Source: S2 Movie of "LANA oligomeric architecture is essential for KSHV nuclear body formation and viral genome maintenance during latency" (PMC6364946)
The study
The authors ask what self-association of LANA, the DNA-binding protein that Kaposi's sarcoma-associated herpesvirus (KSHV) uses to maintain its genome in latent infection, contributes to LANA's distribution in the nucleus and to the viral genome. They use human iSLK cells stably carrying the KSHV genome as a bacterial artificial chromosome (BAC16).

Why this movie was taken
It is part of the basic description of wild-type LANA in living cells; the caption says it follows three cells during mitotic division. Red is RFP fused to the N-terminus of LANA and expressed from the viral genome. Green is GFP, most likely the marker in the BAC16 backbone; the caption does not say. Single panel, confocal stacks, apparently rendered in 3D with red as surfaces. Methods give a 40x objective, stacks 26 µm thick (34 sections) and a 10 min sampling interval for the original recordings; the interval between movie frames is not stated and no clock is visible in the frames supplied. Axes are in µm (field about 140 by 110 µm).

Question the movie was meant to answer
What happens to the amount, position and arrangement of the LANA signal as a cell divides, and how do the daughter cells compare with the parent?

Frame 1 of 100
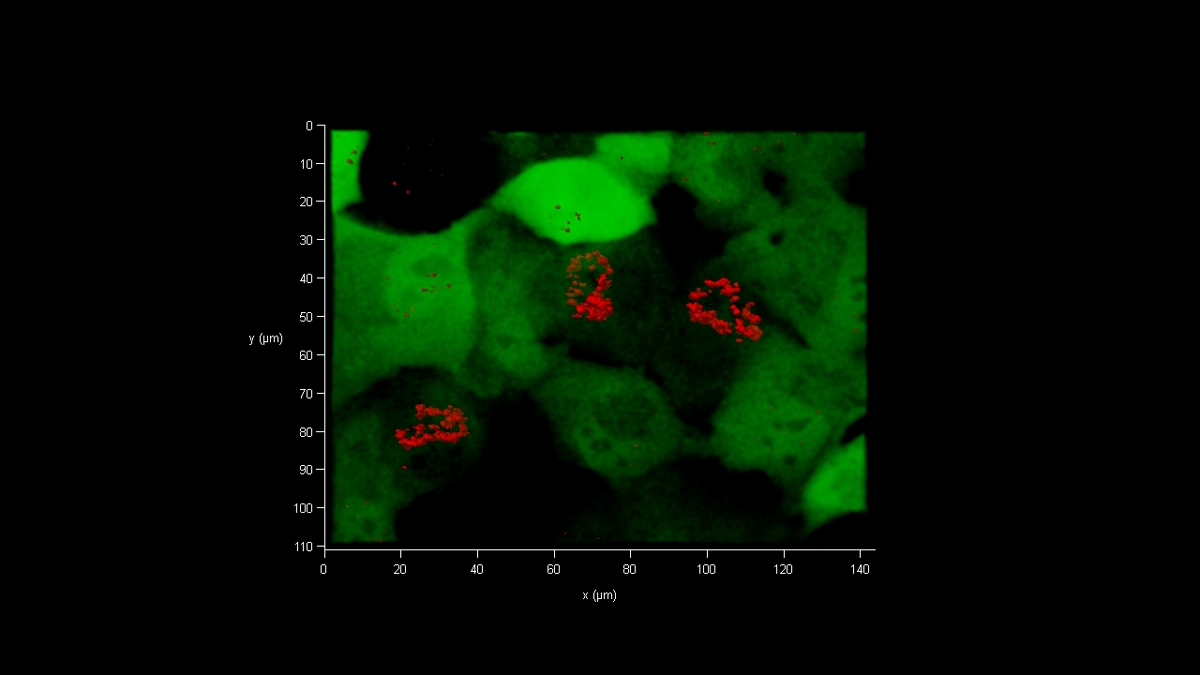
These human iSLK cells carry KSHV in latency, as circular episomes that the host must copy and pass on without centromeres of their own. From other work, LANA solves this by binding the viral terminal repeats with its C-terminal domain and host nucleosomes (H2A/H2B) with its N-terminus, so episomes ride on mitotic chromosomes; LANA also self-associates and concentrates as nuclear dots at viral genomes [PMC4982378]. Because RFP-LANA is made from the viral genome itself, its signal reports LANA protein, and only indirectly episomes. The movie asks whether this pattern survives division.

At the start, LANA content differs greatly between neighbours. Three cells hold dense, partly fused LANA clusters in ring-like or banded groups about 15–20 µm long, while others show a few separate dots or almost none; the surface threshold may hide weaker signal. The gaps inside the groups could be nucleoli, but they are not clearly dark in GFP as the small nucleoli of neighbouring cells are, so LANA may simply avoid the nuclear interior; a prometaphase chromosome ring is also possible without a DNA label. GFP fills whole cells, and in one sparse-dot cell it is slightly enriched in what looks like the nucleus, where most dots lie. The LANA-rich cells are dim in GFP, so the two signals do not scale together. No cell is clearly dividing yet.

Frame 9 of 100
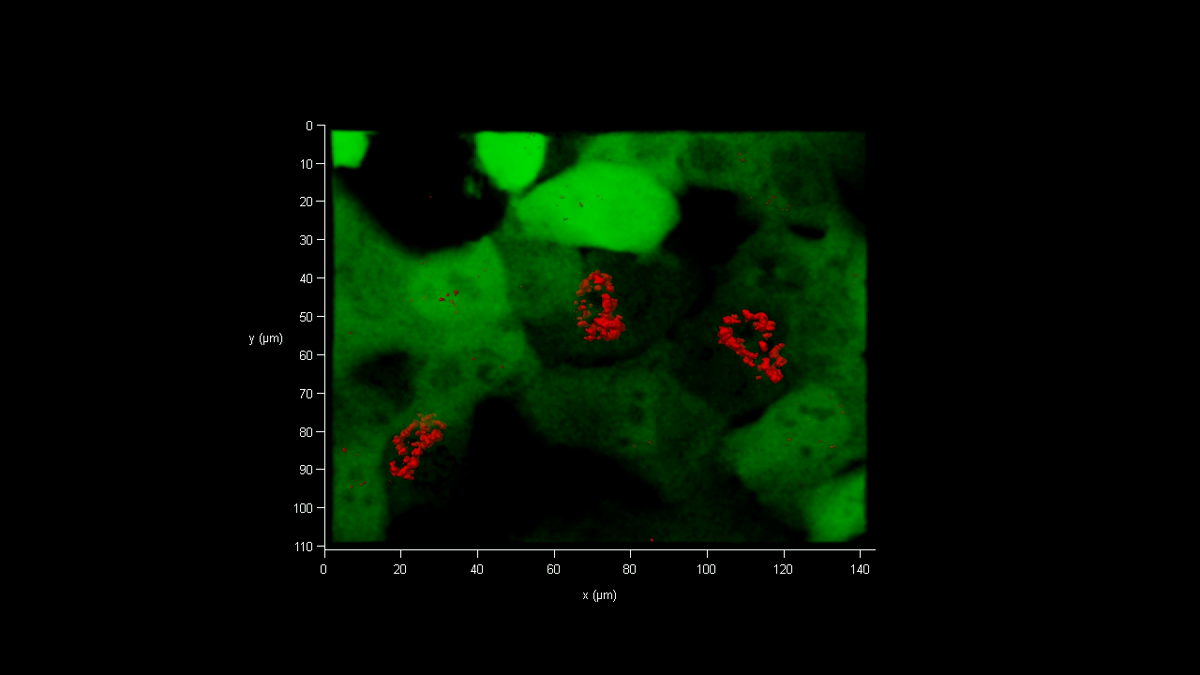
The three LANA-rich cells remain in interphase, and their clusters travel as coherent groups while the cells shift within the crowded layer. The group in the rightmost cell moves roughly 10 µm yet keeps its outline and central gap. The central cell's group drifts away from its GFP-bright neighbour and then partly back, still dense at the same end. In the third cell the banded group turns by roughly 40°, mostly in the later part of the interval, so the nucleus probably rotates or the whole cell turns.

Such stability suggests that LANA clusters are held by a shared nuclear scaffold, probably chromatin, rather than wandering independently. It also makes a prometaphase ring less likely. Some movie frames repeat the one before, here three of the nine, so this stretch holds six recorded time points; at 10 min sampling the gaps have lasted about 50 min without chromosomes aligning or separating, which favours interphase nuclei. Dots in the LANA-poor cells come and go near the surface threshold, so they show no clear gain or loss.

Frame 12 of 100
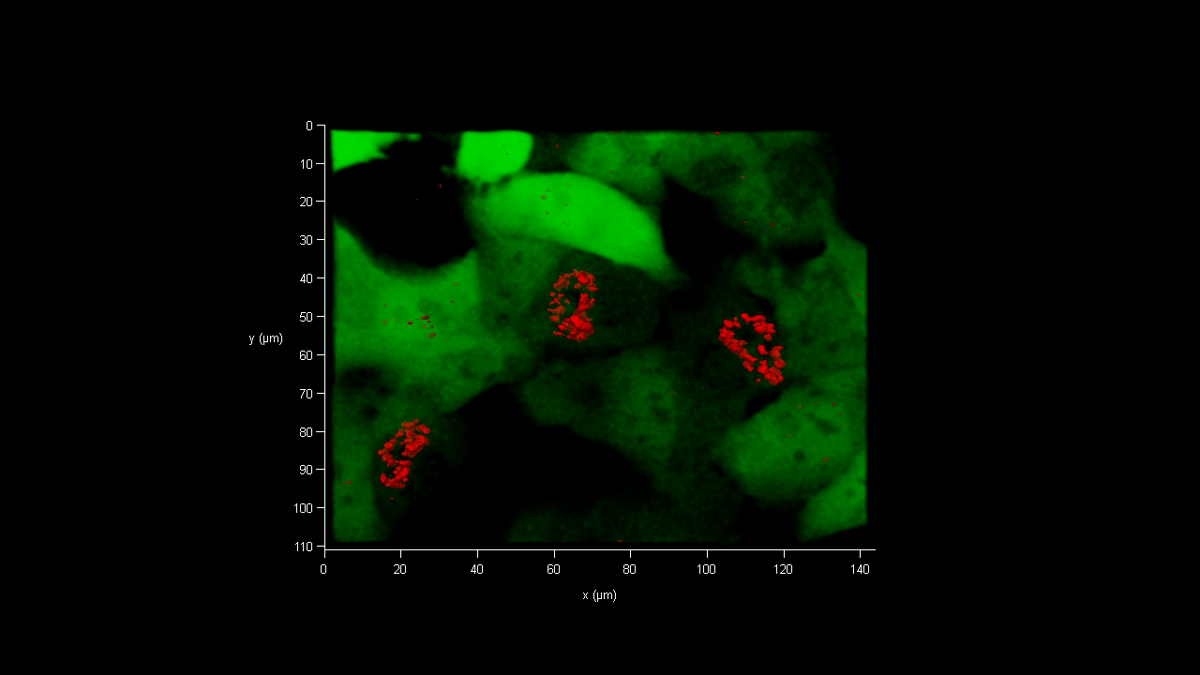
No cell has entered division; the living layer rearranges around interphase nuclei, and each nucleus carries its LANA clusters along. The central cell's group shifts about 7 µm toward the sparse-dot cell while keeping its central gap and dense end, although that end becomes narrower. The GFP-bright neighbour lengthens, and its few dots move the same way by a similar distance. The rightmost cell's group barely moves, so this is local cell or nuclear movement rather than drift of the whole field.

The sparse-dot cell's dots also relocate by several micrometres and stay loosely grouped, which suggests that even a small LANA population follows its nucleus. This fits clusters tethered to chromatin, but confinement within the nucleus could give the same result without a fixed attachment. Small changes in cluster outline may come from nuclear tilt or surface rendering, so they do not show LANA gain, loss or fusion.

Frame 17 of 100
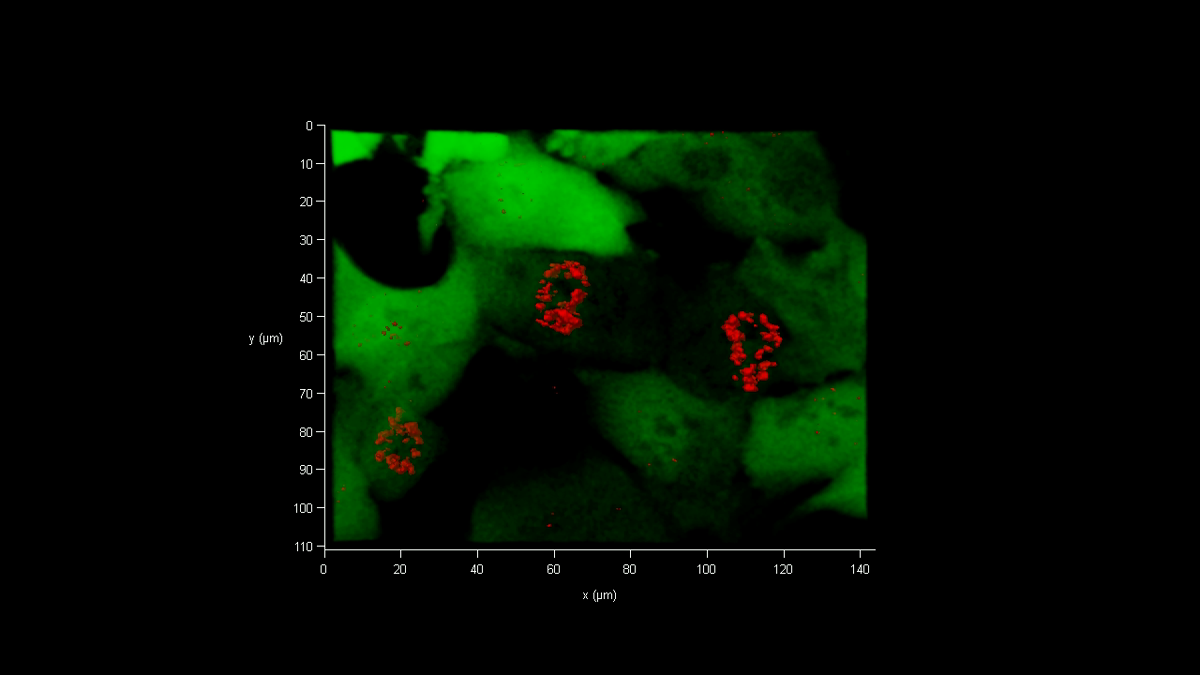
The lower-left LANA-rich cell is changing most and may be preparing to divide. Its banded LANA group shortens into a rounder, looser ring about 12–17 µm across, mostly at the end of the interval, while GFP forms a more compact, rounded body around it and appears to veil the clusters. This would fit a cell rounding up and thickening as mitosis begins, with LANA carried by condensing chromosomes. A nucleus turning to show another face is equally possible, because chromosomes are not labelled and no LANA masses have separated.

The other two LANA-rich nuclei look like interphase. The rightmost group swings by roughly 30° early on, then holds its tapered outline and gap, which suggests nuclear rotation or tilt rather than cluster exchange. The central group drifts only a few micrometres and keeps its dense end. The GFP-bright cell pulls back one end, and its dots shift about 10 µm the same way, again indicating that LANA moves with its nucleus.

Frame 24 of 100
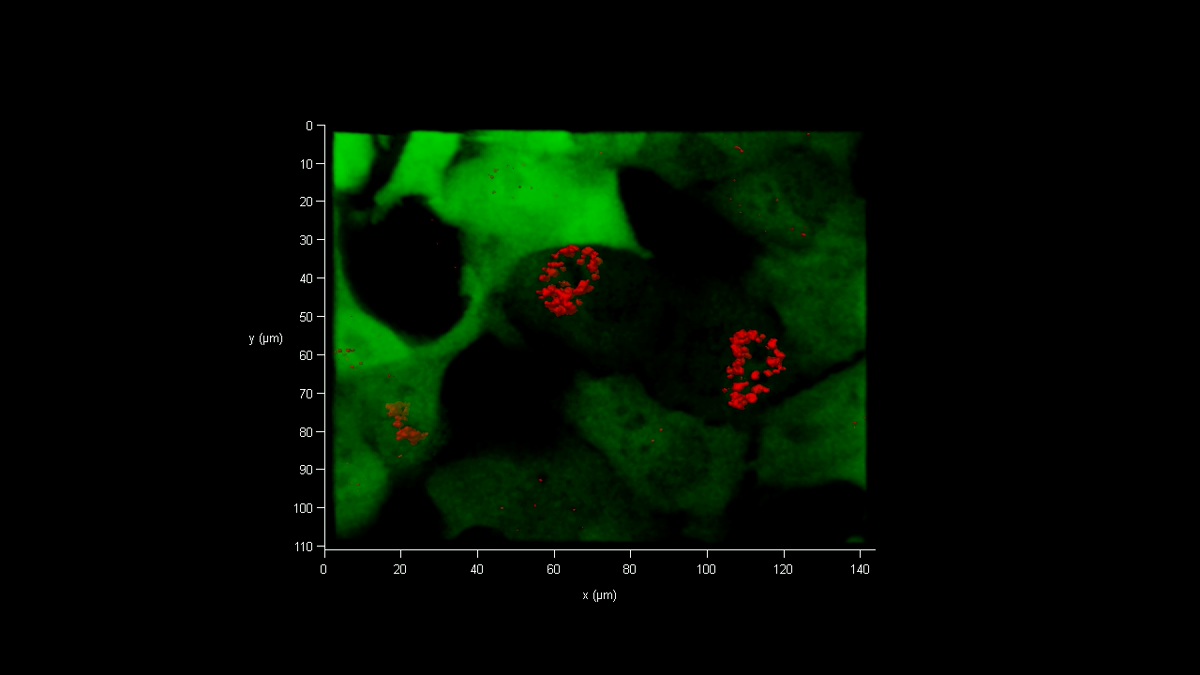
The lower-left cell is probably in mitosis, lining up its LANA on a metaphase plate. Its ring tightens to about 11–12 µm inside a rounded GFP body, then within one recorded step flattens into an oblique bar about 12 µm long and 6 µm wide, which keeps its shape to the end of the interval. A bar that persists in a round cell best fits chromosomes aligned at the plate and seen edge-on, with LANA riding on them. LANA is uneven along it, looking like two clumps about 7 µm apart with fragments between; because these lie along the bar, they are probably uneven LANA on the plate rather than separating sister sets, and GFP shows no cleavage furrow. A tilted interphase nucleus is less likely but not excluded without a DNA label. The smaller, dimmer surfaces do not prove LANA loss, since an edge-on plate hides signal along its depth, GFP increasingly veils it and the threshold may hide weaker signal.

The other LANA-rich nuclei keep their clustered rings and gaps while shifting about 5 µm in opposite directions, fitting continued interphase. The sparse-dot cell draws out into a thin arm as its main body and dots move about 12 µm away from the central cell, again consistent with LANA travelling with its nucleus.

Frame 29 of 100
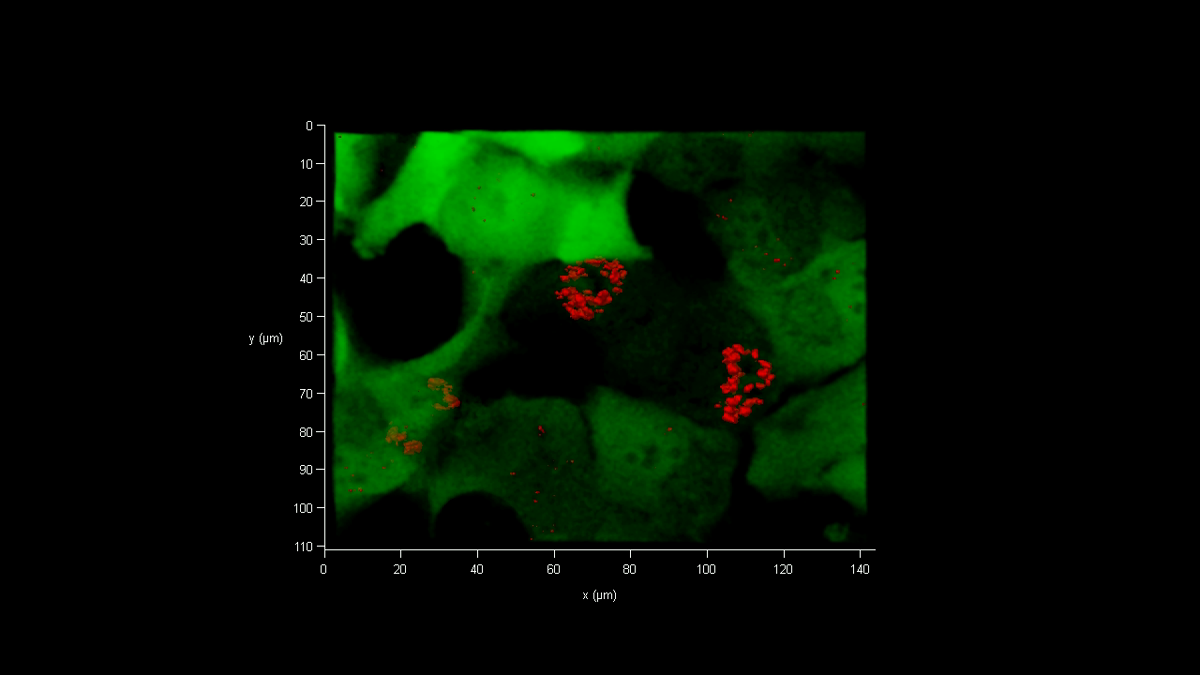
The lower-left cell divides its LANA between two sister sets, almost certainly in anaphase. The edge-on bar, still about 12 µm long and slightly thinner, gives way to two roughly parallel bars that part at right angles to it, about 12 µm apart when first resolved and 16–17 µm by the end. Splitting across the bar is what a metaphase plate would do, so the bar was very probably one.

The sister LANA masses look similar in size, as expected if LANA coats both chromatids of each pair and the spindle pulls it along with them. Little LANA is visible between them, though weak signal could fall below the threshold, and episome sharing is only inferred. The switch falls between two consecutive recorded images, so within about 10 min if the stated sampling holds. GFP-positive neighbours veil both sisters, so a furrow could not be seen and cytokinesis cannot be judged.

The other two LANA-rich nuclei keep their interphase rings.

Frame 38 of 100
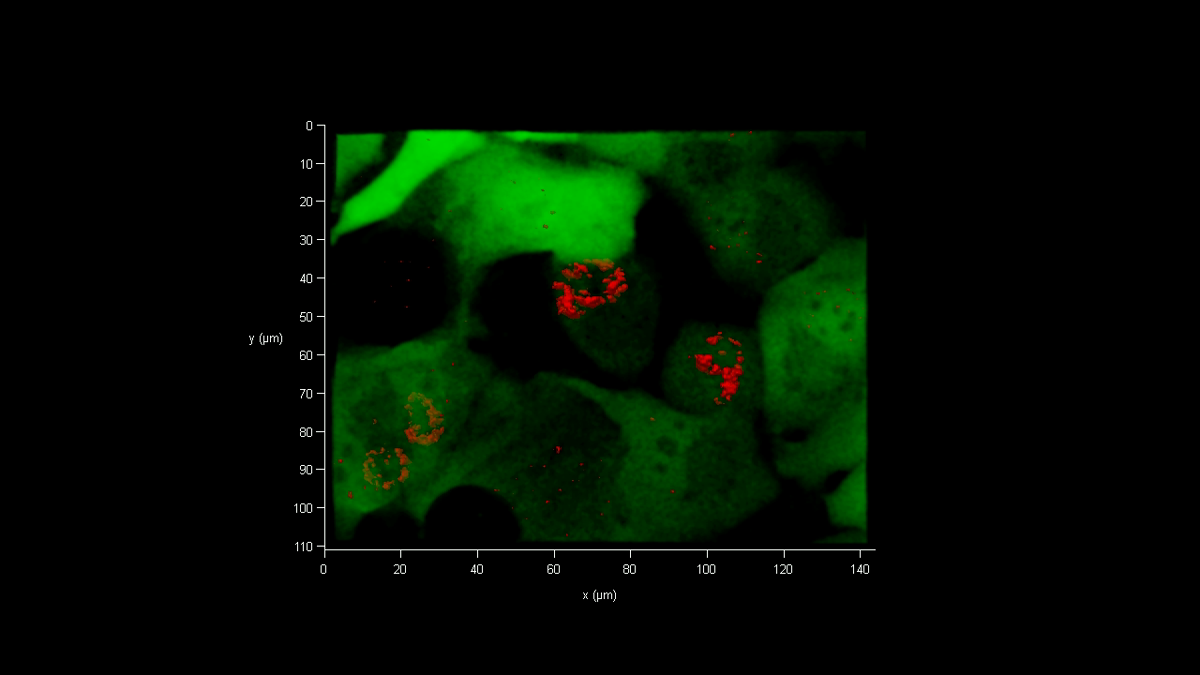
The lower-left cell's two sister chromosome sets are probably re-forming interphase nuclei. Their compact LANA bars loosen within a few movie frames into arcs, then open into rings of small clusters about 11-14 µm across, each with a central gap. The sisters stay about 16 µm apart, so anaphase separation has ended. As chromatin decondenses, chromosome-bound LANA would spread with it, and returning nucleoli could make the gaps, although ring-shaped telophase chromatin seen face-on would look similar. Both daughters thus regain a parent-like clustered arrangement in smaller nuclei, with similar apparent LANA amounts. Their fainter surfaces are still veiled by GFP, so a comparison with the parent's amount is unsafe, and no furrow is resolved.

The rightmost cell may be entering mitosis. It draws away from the central cell into a rounded GFP body about 25 µm wide, while its LANA ring turns, then shrinks into an uneven group with one dense side. Nuclear tilt remains possible. The central nucleus keeps its ring.

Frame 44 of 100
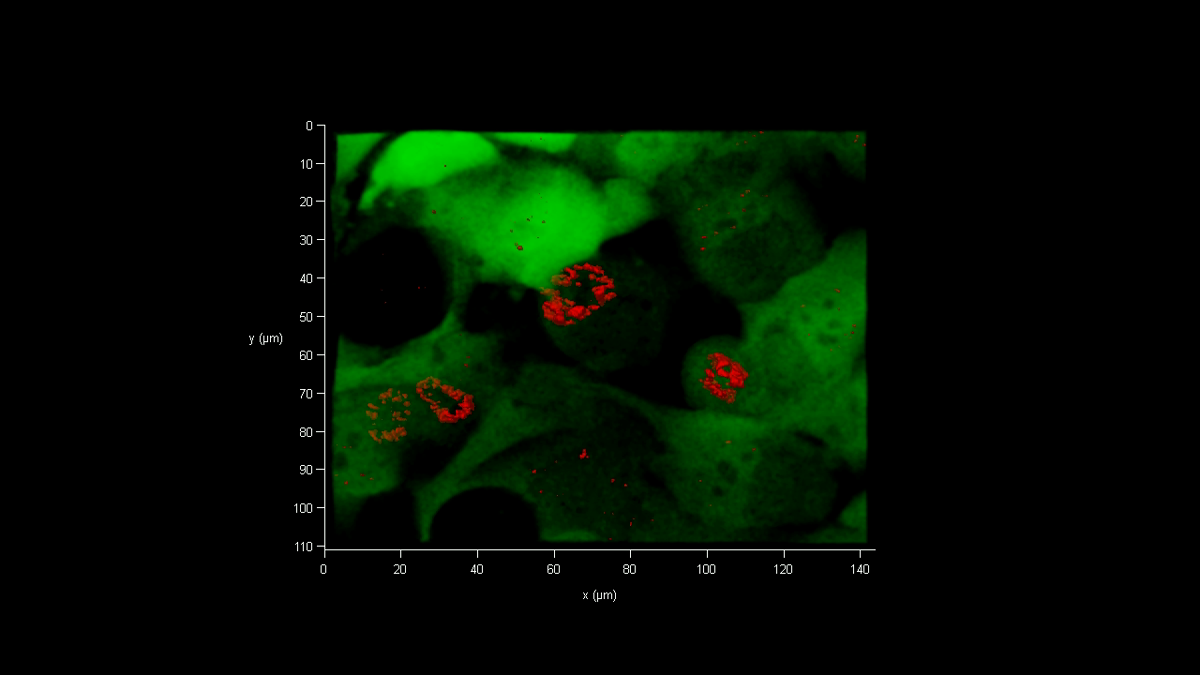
The rightmost cell is now almost certainly in mitosis, with its LANA carried on chromosomes gathered at the metaphase plate. Its uneven LANA group condenses within one recorded step into a single bar some 14 µm long, which tilts by about 15–20° but stays unsplit over three recorded images, roughly 20–30 min at 10 min sampling. In the last image it widens across its own long axis, from about 6 µm to more than 10 µm, into a compact arrangement about 12 µm across with a small central gap. Two readings fit: the plate has tipped to show more of its face, or sister sets have just begun to part along the spindle axis in early anaphase. The cell is still round and no second LANA mass is resolved, so the stage stays open.

The first cell's daughters keep their ring-like LANA clusters while moving together, about 16 µm apart. One looks brighter as it emerges from beneath GFP signal, probably an overlying neighbour, which argues for unveiling rather than new LANA. The central nucleus keeps its interphase pattern.

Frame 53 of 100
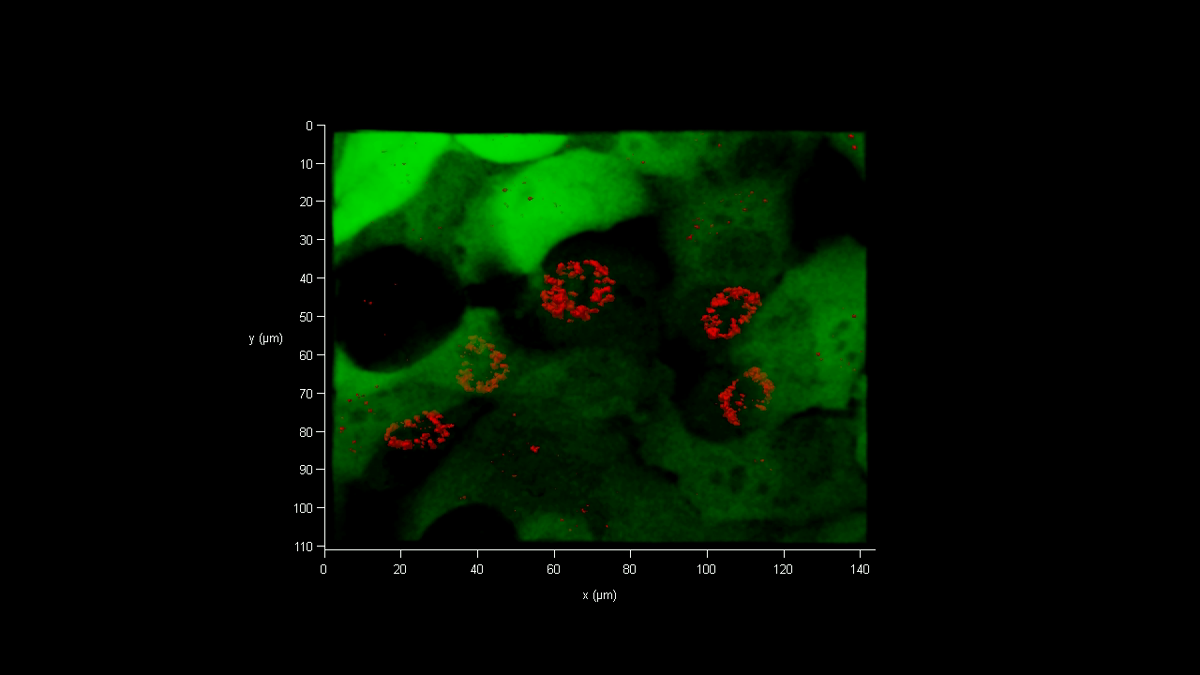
The rightmost cell has completed anaphase, and its daughters are rebuilding nuclei. By the next recorded image its hollow LANA arrangement has become two compact masses of similar size, about 14 µm apart, as expected if LANA rides on both sets of sister chromatids. They part at right angles to the earlier bar, so the spindle need not have swung, and the hollow stage was more likely early anaphase than a plate turned face-on. A dark gap between the sisters in GFP suggests cytokinesis is under way. One mass opens at the following image and both are rings of clusters one image later, about 20 min after separation at 10 min sampling, probably as chromatin decondenses; they grow to about 15 µm across as the pair drifts to roughly 21 µm apart.

The first division's daughters also move apart, to about 23 µm, while keeping their rings. Which sister looks brighter has reversed as GFP overlap changed, so that difference does not show unequal LANA inheritance. A second division thus repeats the same order: compaction, splitting, then a parent-like arrangement in smaller nuclei. The central nucleus keeps its interphase ring.

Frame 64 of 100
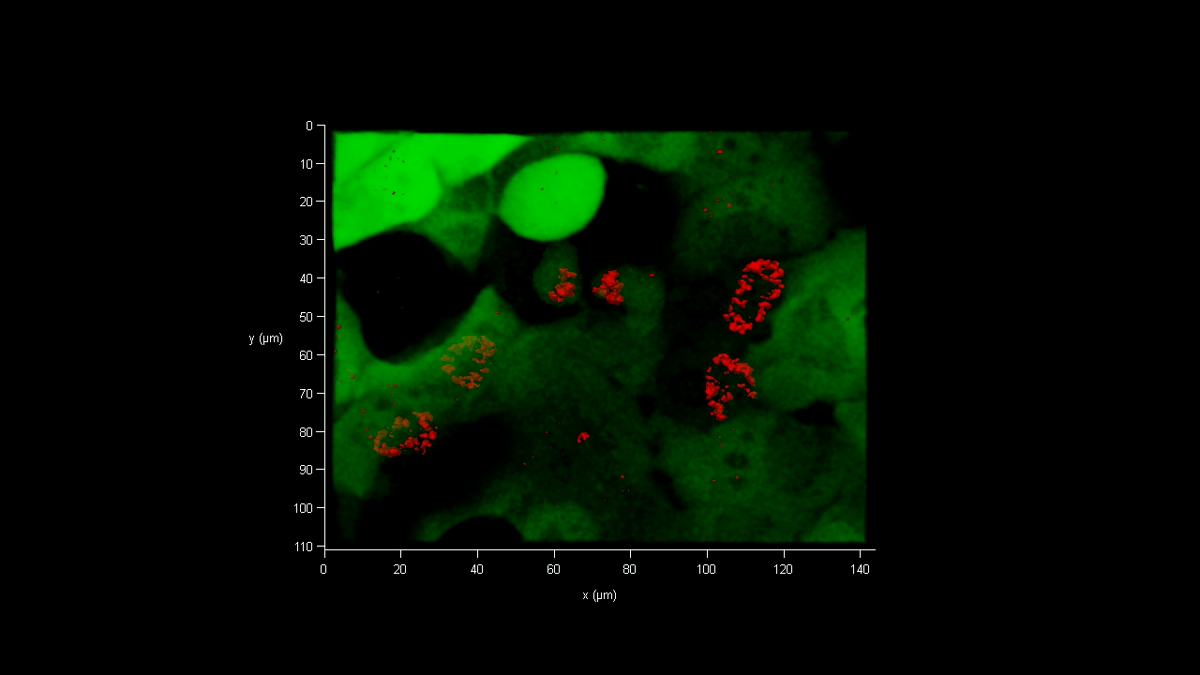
The central cell, the last LANA-rich parent, now divides, passing its LANA to two sister sets. Its ring first widens slightly to about 20 µm, then breaks within one recorded step into uneven arcs as the cell rounds, probably because condensing chromosomes carry LANA inward. A bar about 13–14 µm long forms, fitting a metaphase plate seen edge-on. The authors' rotated view of this cell bears that out: from the side the bar is an upright ring about 14 µm across with an almost empty centre, so detectable LANA sits around the rim of the plate. The bar then broadens for one recorded image into a hollow square about 12–13 µm wide, probably early anaphase, as in the rightmost cell. By the end, two masses lie about 12 µm apart across the bar's axis, one showing about three quarters of the other's visible area; tilt could explain so small a difference. GFP already shows two bodies with a dark gap between them, the clearest sign of cytokinesis so far.

The second division's daughters keep their clusters while their rings lengthen to roughly 17–20 µm, probably as the nuclei expand and flatten after mitosis. The first pair barely changes, so the arrangement is stable once rebuilt.

The GFP-bright, LANA-poor neighbour abruptly retracts into a rounded body about 27 µm long. Mitotic entry is plausible, but detachment or stress could look the same, and its few dots cannot reveal chromosomes.

